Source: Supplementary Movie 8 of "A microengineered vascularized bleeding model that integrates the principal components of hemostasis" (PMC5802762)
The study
The authors line a microfluidic channel with living human endothelial cells, open a pneumatic valve in its wall to make a mechanical "injury", perfuse human whole blood, and film the response under altered blood conditions.

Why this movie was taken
It tests a model of severe hemophilia A. Healthy donor blood was treated with mAb 2-76, an antibody against the A2 domain of factor VIII (the supplementary file list instead calls it a vWF inhibitor; the paper text is followed here). Red: platelets (anti-CD41). Green: fluorescently tagged fibrinogen, so fibrinogen/fibrin. Blue: endothelial cells (membrane stain). The vascular channel (150 µm wide) runs horizontally; the wound channel opens from it and leads to the outlet. Confocal time lapse, about one image every 10 s; the printed clock is in seconds and reads 1550 at the end. A title card comes first. The exact endothelial type (probably umbilical vein) and shear rate are not stated for this movie.

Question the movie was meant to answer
With factor VIII blocked, how do platelets, fibrinogen/fibrin and blood flow at the injury behave over time?

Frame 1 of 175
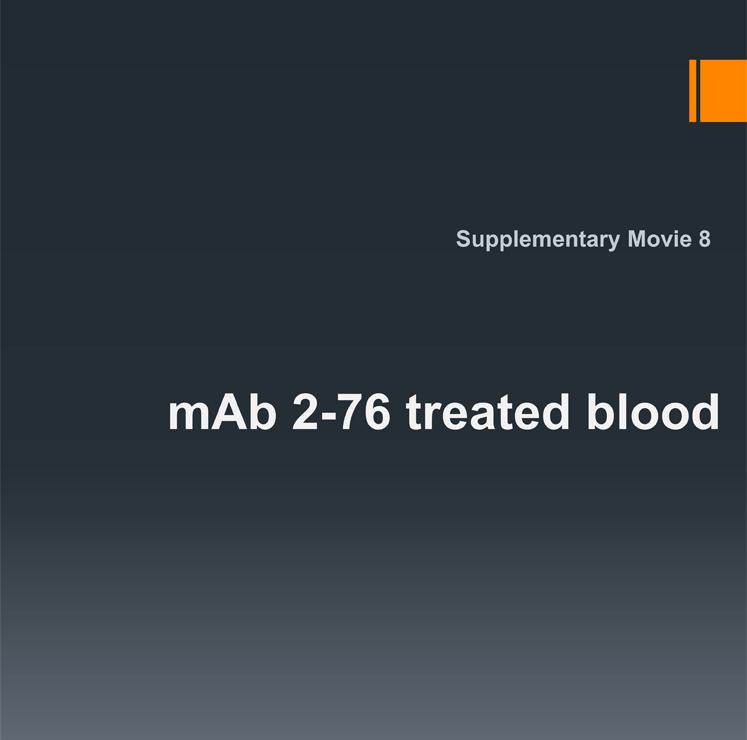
The system is a small vessel built to bleed: human endothelial cells line a channel carrying whole blood, and opening a valve tears that lining and gives blood a side path out through the wound. In normal hemostasis, von Willebrand factor and exposed matrix capture platelets at such a breach, and the platelets activate and bind one another through fibrinogen bridging αIIbβ3, the integrin whose αIIb subunit is CD41. Meanwhile, tissue factor starts a small burst of thrombin. Factor VIIIa, as cofactor to factor IXa on activated platelet membranes, then amplifies factor X activation, giving enough thrombin to turn fibrinogen into a stabilising fibrin mesh.

Here mAb 2-76 blocks factor VIII through its A2 domain, so the initiating steps and platelet adhesion should be largely spared while amplification fails. I would expect platelets to gather but fibrin to come late or sparsely, leaving a plug that leaks or sheds. Because the fibrinogen label marks both precursor and polymer, signal on platelets alone will not prove that fibrin has formed.

This frame is only the title card, naming mAb 2-76 treated blood; it shows no cells, platelets or flow, so the state of the endothelium and wound is still unknown.

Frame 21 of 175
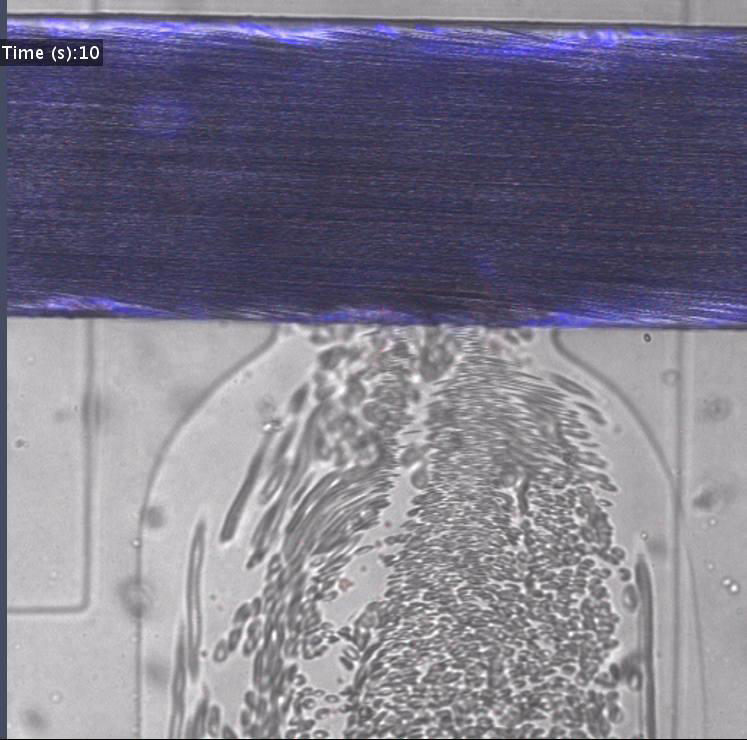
By 10 s the wound is bleeding and no hemostatic plug is visible. Red cells, seen by transmitted light, leave the vessel through the breach and fill much of the wound channel. Inside the vessel they are smeared into streaks along its axis, consistent with fast flow. Farther into the wound individual cells can be resolved, probably because blood slows as the path widens, although line scanning distorts moving cells, so their shapes are only a rough guide to speed.

Endothelial membrane label marks both vessel walls but weakens across part of the wound mouth, consistent with a torn lining where matrix could be exposed. A clump of cells just inside one side of the mouth may be lingering out of the main stream.

Platelets show only as faint, scattered CD41 specks, some in plasma gaps, and no fibrinogen signal stands out. At this early stage that says nothing yet about factor VIII: even normal blood needs time to build thrombin.

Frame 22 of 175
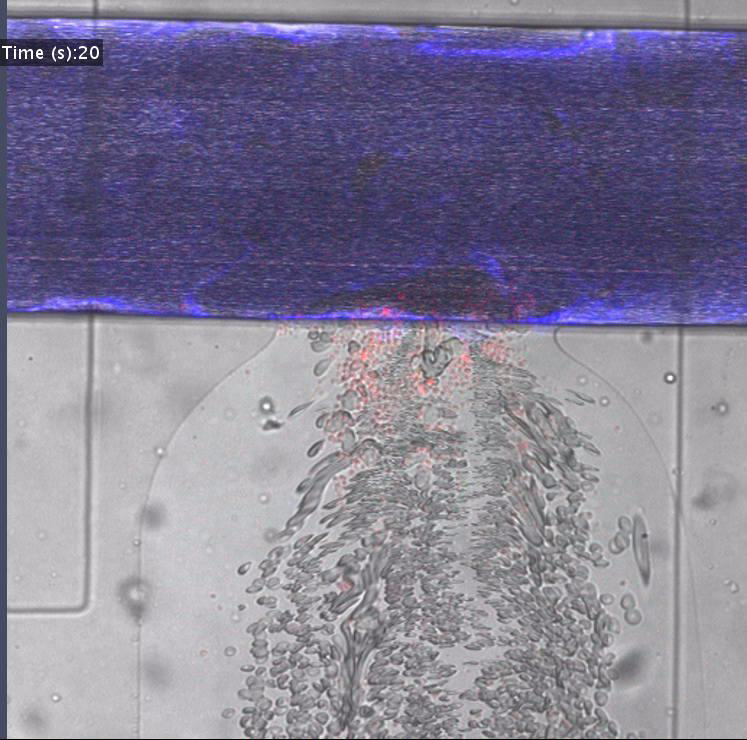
Platelets have begun to stick at the breach, so the first step of hemostasis is working with factor VIII blocked. CD41-positive platelets, only specks at 10 s, now form loose clusters at the wound mouth and just inside it. A sharper focal plane may exaggerate the jump, but one small CD41-positive deposit farther in has held its place in both frames, so it is attached.

The endothelial lining has a label-poor patch beside the mouth, edged by bright membrane, probably where the sheet tore and folded back. Matrix there could bind von Willebrand factor, whose A1 domain catches fast-moving platelets through GPIb; collagen and released ADP would then strengthen adhesion, none of which needs factor VIII.

Red cells still stream out through and around the clusters, so these are not yet a seal. No fibrinogen signal stands out on the platelets, but 20 s is too early to blame the antibody.

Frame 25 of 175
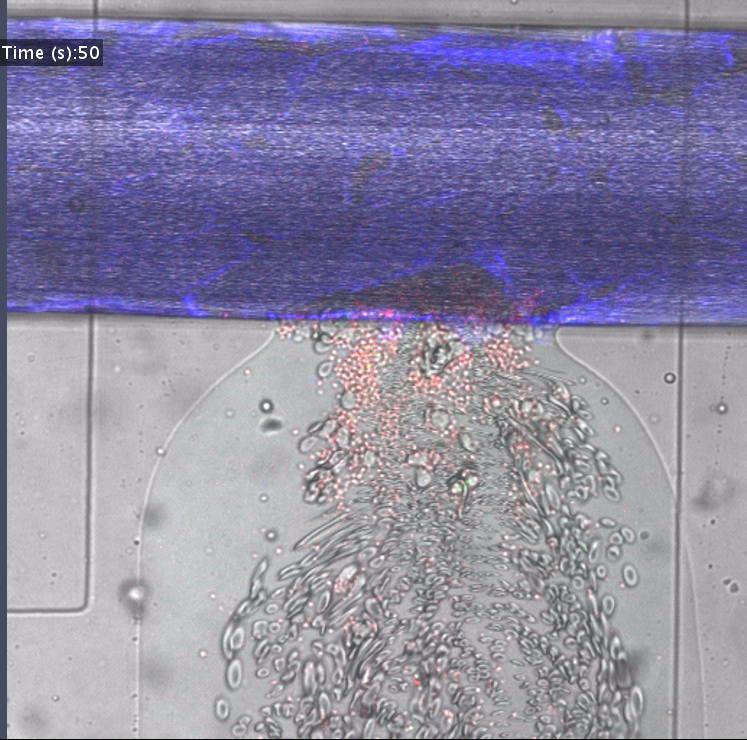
Platelet adhesion is outpacing anything recognisable as coagulation. Between 20 and 50 s, the loose CD41 clusters grow into a dense carpet just inside the wound mouth, heavier on one side, and extend farther along the outflow. Most platelets still appear as separate dots, though sharper focus helps resolve them. The deposit therefore looks like many cells captured on a surface, probably by von Willebrand factor and matrix, rather than a thick, compacted aggregate.

A cell clump in the mouth has stayed put since 20 s, and teardrop-shaped red cells linger at the deposit's edge, probably tethered there and pulled out by flow. Red cells still stream between the platelet patches, but are sparser farther in, perhaps because the deposit obstructs or diverts some of them; bleeding has not stopped.

Fibrinogen signal appears only as a few specks, one on a cell cluster deeper in the wound. These could be fibrinogen bound to activated cells; no fibrin mesh is visible. It is still too early to attribute that to factor VIII blockade.

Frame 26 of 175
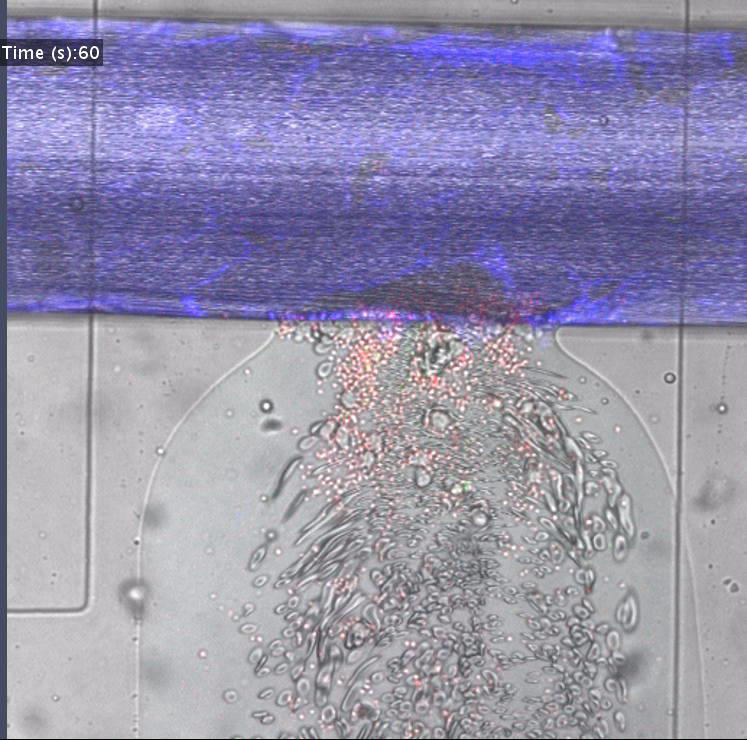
The platelet carpet is holding against the flow, and some of its platelets may be starting to bind fibrinogen. Its outline changes little between 50 and 60 s, but a faint fibrinogen signal now overlaps CD41 in parts of the heavier deposit just inside the mouth. If it persists, the likeliest reading is that ADP and other local agonists have switched αIIbβ3 to its high-affinity state, letting it capture soluble fibrinogen and bridge neighbouring platelets. That needs neither factor VIII nor polymerised fibrin, and no fibres are visible.

Deeper in, the fibrinogen-positive spot stays in place although the cells around it have changed, so it is probably anchored. The clump in the mouth and a teardrop-shaped red cell at the deposit's edge also remain, which supports tethering.

Red cells still streak through the gap between platelet patches and many along the flanks are drawn out, so the wound keeps bleeding through a permeable deposit.

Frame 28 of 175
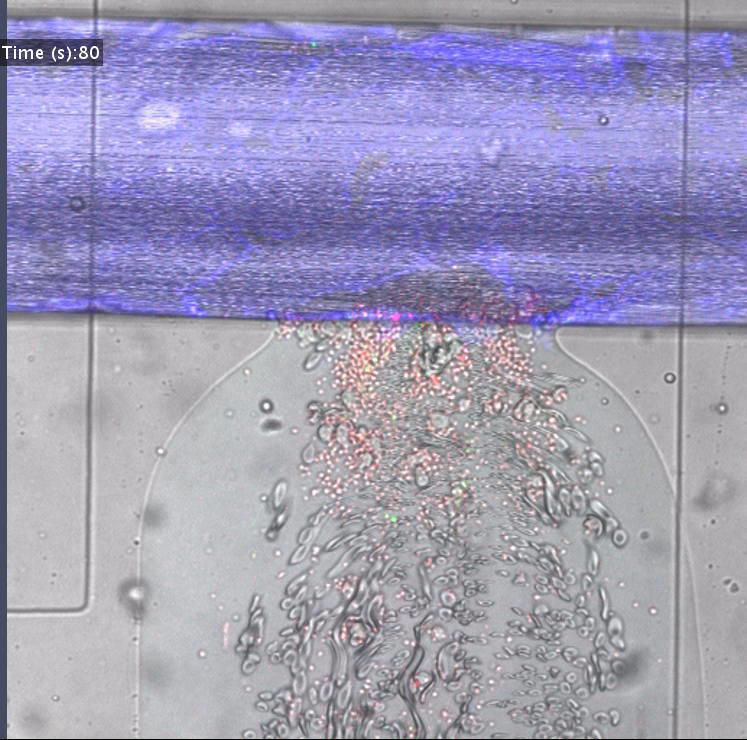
Platelets are still being added where others have already stuck, while blood keeps passing between them. Between 60 and 80 s the thinner CD41 patch on the far side of the mouth's cell clump fills in, and more platelets settle along the outflow, mostly as separate dots. Captured platelets probably recruit others through ADP, thromboxane and αIIbβ3, all largely independent of factor VIII.

The weak fibrinogen signal on the heavier patch persists, which favours real binding by activated platelets over flicker. The deeper spot also remains, and a second appears near the deposit's downstream end at 80 s. These are still points, not fibres.

Farther in, red cells are drawn into long, wavy strands, some beside CD41-positive spots. They may be tethered to small platelet deposits and stretched by flow, though scanning can exaggerate their length. Red cells look sparser down the centre, but streaks still cross the gap in the deposit, so bleeding continues.

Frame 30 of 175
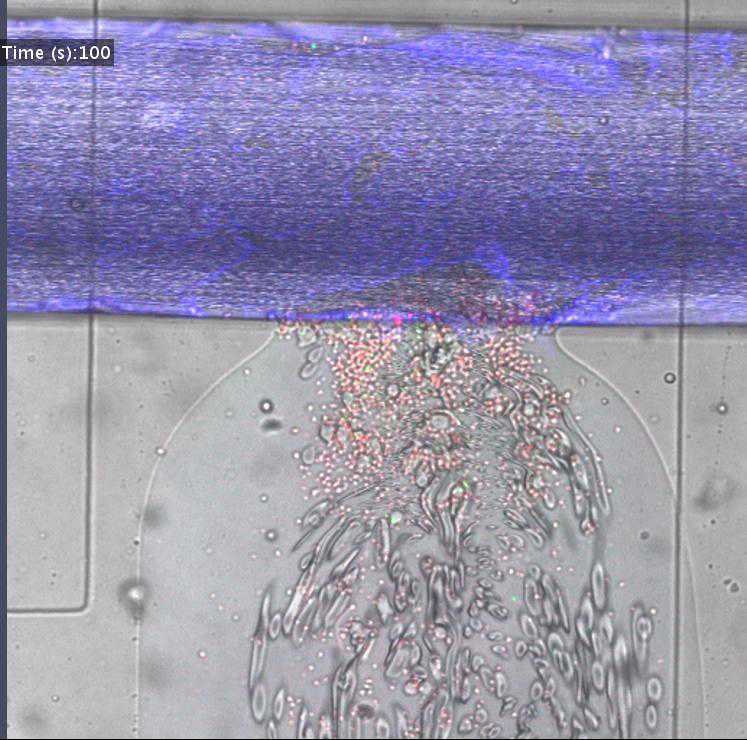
The platelet deposit is broadening and probably beginning to resist the outflow, but it has not closed the wound. Between 80 and 100 s, CD41-positive platelets fill in on the thinner side of the mouth and along that flank, while the heavier patch keeps its place. Red cells still stream through the central gap.

Downstream, many red cells that looked short and compressed now appear large and drawn out along the flow. Cells moving with the scan lengthen as they slow toward its speed, so this may record slower bleeding rather than physical stretching. That weakens my earlier reading of the wavy strands as tethered cells, since most do not persist between frames.

Fibrinogen specks are a little clearer beside the cell clump in the mouth, and both downstream spots persist, the newer one slightly extended. This fits local fibrinogen binding by activated platelets, though a trace of fibrin cannot be excluded; no mesh spans the deposit.

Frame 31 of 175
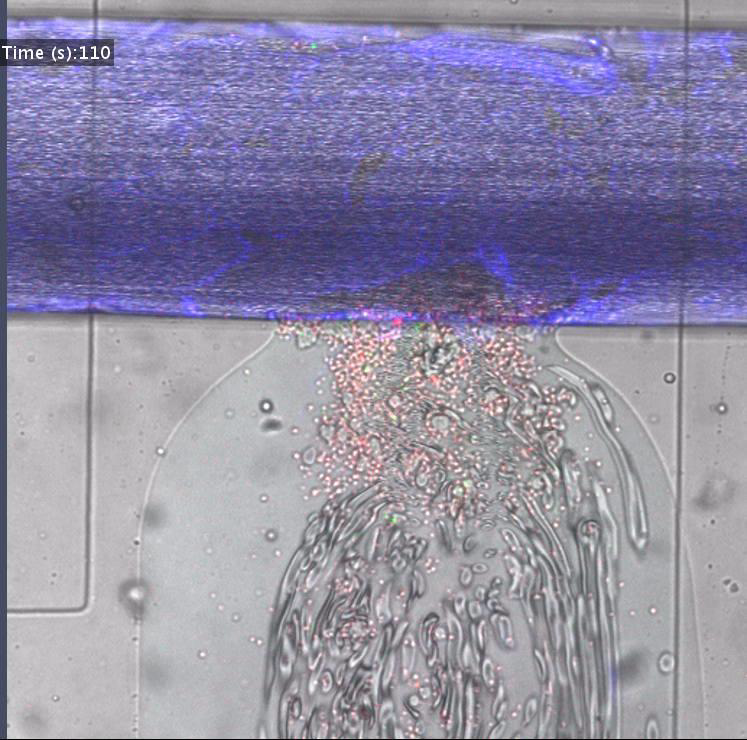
The platelet deposit is holding together as a porous obstacle that blood still crosses and skirts. Between 100 and 110 s the CD41-positive mass gains little area. Finely compressed red-cell streaks, the pattern expected of cells outrunning the scan, still mark fast passages on either side of its central platelets. Beyond it, red cells fan into long files along both flanks, leaving the middle more sparsely filled. One drawn-out strand now passes outside the deposit on its thinner side, so some blood may be diverted there, though a single frame cannot establish a lasting route.

Within the deposit and farther downstream, platelets surround rounded, pale cells that stay in place. These may be leukocytes bound through platelet P-selectin and PSGL-1, but they carry no identifying label.

Fibrinogen remains punctate, with both downstream spots retained. Platelet attachment therefore withstands the flow so far without a visible fibrin mesh, but it does not seal the wound.

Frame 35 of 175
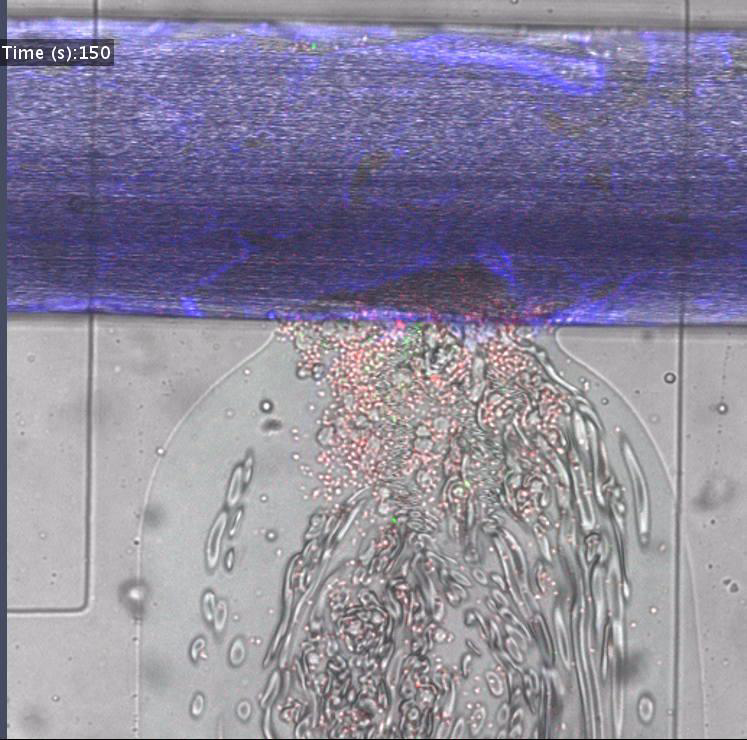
The platelet deposit is now steering the bleeding without stopping it. Between 110 and 150 s, red cells keep passing outside its thinner side, frame after frame, so the diversion I called tentative at 110 s is now a lasting route. At 150 s, red cells also appear along the opposite flank, which had been nearly free of them; this is one frame, so it may be a brief leak around the heavier patch. That patch holds its place, and compressed red-cell streaks still cross the central gaps. Probably its packed platelets raise local resistance, and blood takes the easier paths.

Deeper in, red cells crowd around a CD41-positive cell cluster that stays in place, probably an anchored obstacle.

Fibrinogen specks become more numerous beside the cell clump in the mouth by 150 s, and both downstream spots remain. Activated αIIbβ3 could account for this; early fibrin is possible, but no fibres link the platelets. In this study's healthy-blood movie the wound also holds only scattered fibrinogen specks at this age, so their scarcity here is not yet a sign of factor VIII blockade.

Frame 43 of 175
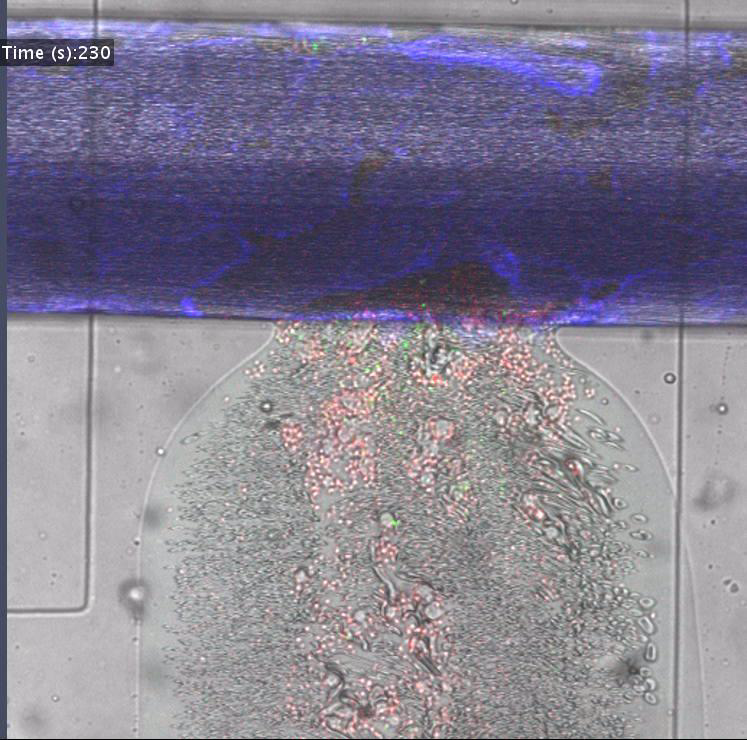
The platelet deposit has failed as a barrier, and the wound is bleeding freely again. Until about 210 s it stays largely continuous while drawn-out red cells move past it; the leak along the heavier patch's flank recurs, then fades. By 220 s, finely compressed red-cell streaks already run down both flanks farther in, and by 230 s they cover nearly the whole wound width up to the mouth, indicating much faster outflow.

The heavier CD41 patch now has gaps and is partly cut off from the mouth, while most red cells crowded farther in have been swept away, leaving platelet clusters around pale cells. Some platelets have probably detached, although streaming blood may hide others. Flow through one gap would increase drag on neighbouring platelets and widen the breach. The blood in the vessel looks unchanged across the breach, but pressure is not reported, so a pressure step could also have started it.

Fibrinogen remains as specks, including the anchored downstream spot. The platelets therefore hold together without a visible fibrin mesh and give way. That alone does not point to factor VIII, because healthy blood in this study also shows only specks and still bleeds at 230 s.

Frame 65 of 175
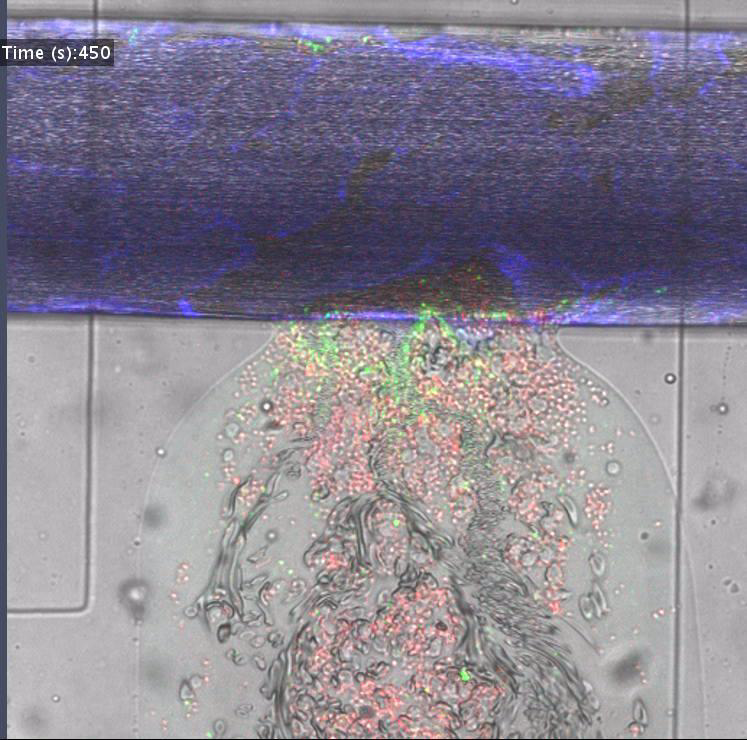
The platelets are rebuilding the barrier, so the failure at 230 s was a reversible breach. The outflow narrows in steps. By 340 s, CD41-positive platelets have filled one flank near the mouth, leaving mostly clear plasma beside them. The opposite flank carries fast, compressed red-cell streaks until about 410 s, then only slow, drawn-out strands by 450 s. Farther in, platelet clusters around the pale cells enlarge and merge. Recruitment now seems to outpace loss, probably helped by ADP and thromboxane building up where flow slows.

Bleeding continues through narrow, winding channels between platelet patches, where red cells still streak and probably keep shear high and wash agonists away.

Fibrinogen signal rises clearly from about 380 s, forming streaky bands at the mouth around the cell clump and along the torn lining. Fibrin is now plausible, perhaps from tissue-factor-driven thrombin or residual factor VIII activity, but dense fibrinogen on activated platelets could look similar. Most of the deeper deposit still lacks it.

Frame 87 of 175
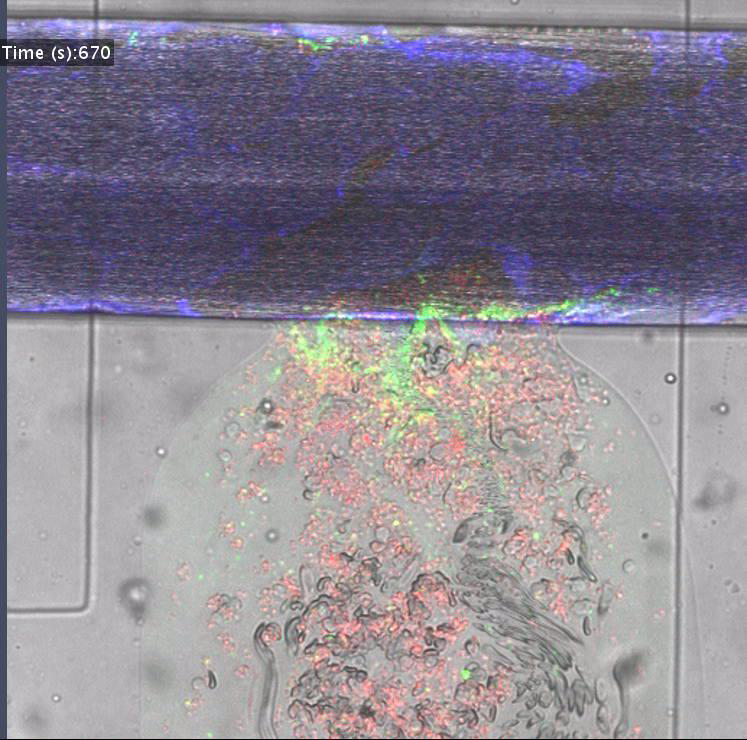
Platelets are narrowing the leak toward one main bleeding channel, but the side paths yield more than once on the way. The flank that had slowed by 450 s streams again with compressed red cells for about a minute, from roughly 480 to 550 s, and is mostly empty by 560–570 s. A central channel keeps feeding red cells around the deeper cluster until about 660 s; at 670 s CD41-positive platelets and clear plasma lie there instead, so far in a single view. The remaining channel still carries compressed streaks near the mouth, but its large, drawn-out cells farther in suggest slower outflow. Blood still streaks along the vessel, so a general loss of flow is unlikely to explain this.

Fibrinogen signal intensifies at the mouth and along the torn lining beside it, while the deeper platelets remain largely without it. Some fibrin is probably forming there: injured endothelium can supply tissue factor, and in a companion movie the torn cells bind annexin V, so they expose phosphatidylserine on which clotting enzymes assemble. No fibres are resolved. The deeper deposit therefore seems to narrow the leak mainly through platelet packing, which may leave it vulnerable to another breach.

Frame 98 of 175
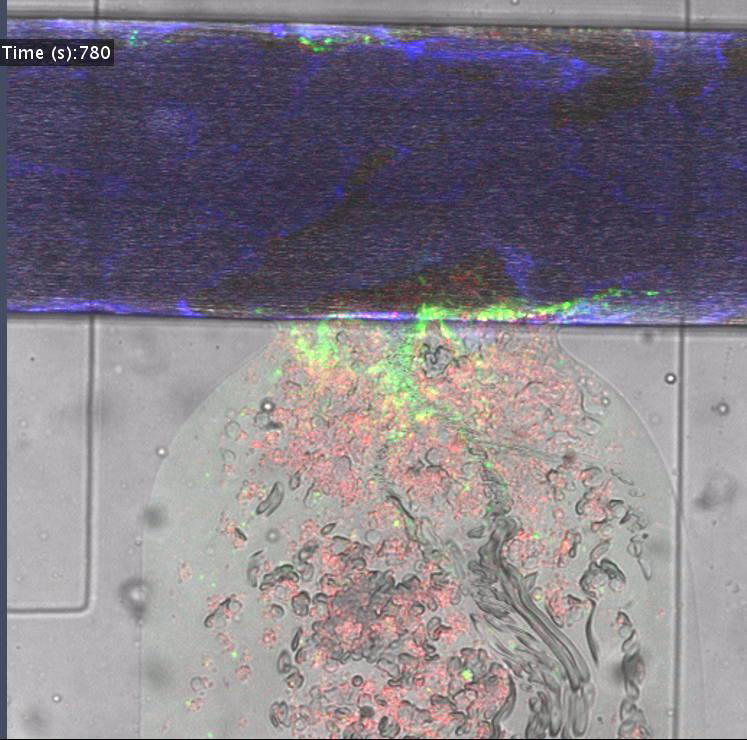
The plug has reached a stalemate: platelets narrow the leaks but cannot keep them shut. The main channel from the mouth stays open throughout. A second path beside it carries red cells again at 680–690 s, is nearly empty at 710 s, streams strongly at 730 s, empties by 740 s, then returns at 760 s and remains as a thinner strand at 780 s. A fine side branch also opens across the opposite flank from 740 s. Weakly bonded platelets are probably yielding as pressure shifts between paths, then resealing, although brief blockage by passing cells could look similar.

Red cells also pack more densely into the deeper platelet cluster by 760–780 s, probably trapped in slow flow.

Fibrinogen remains strong at the mouth and torn lining, with little spread into the deeper platelets. Without a visible fibrin mesh there, reversible platelet contacts may be what lets the leaks recur. That would fit factor VIII blockade but does not prove it.

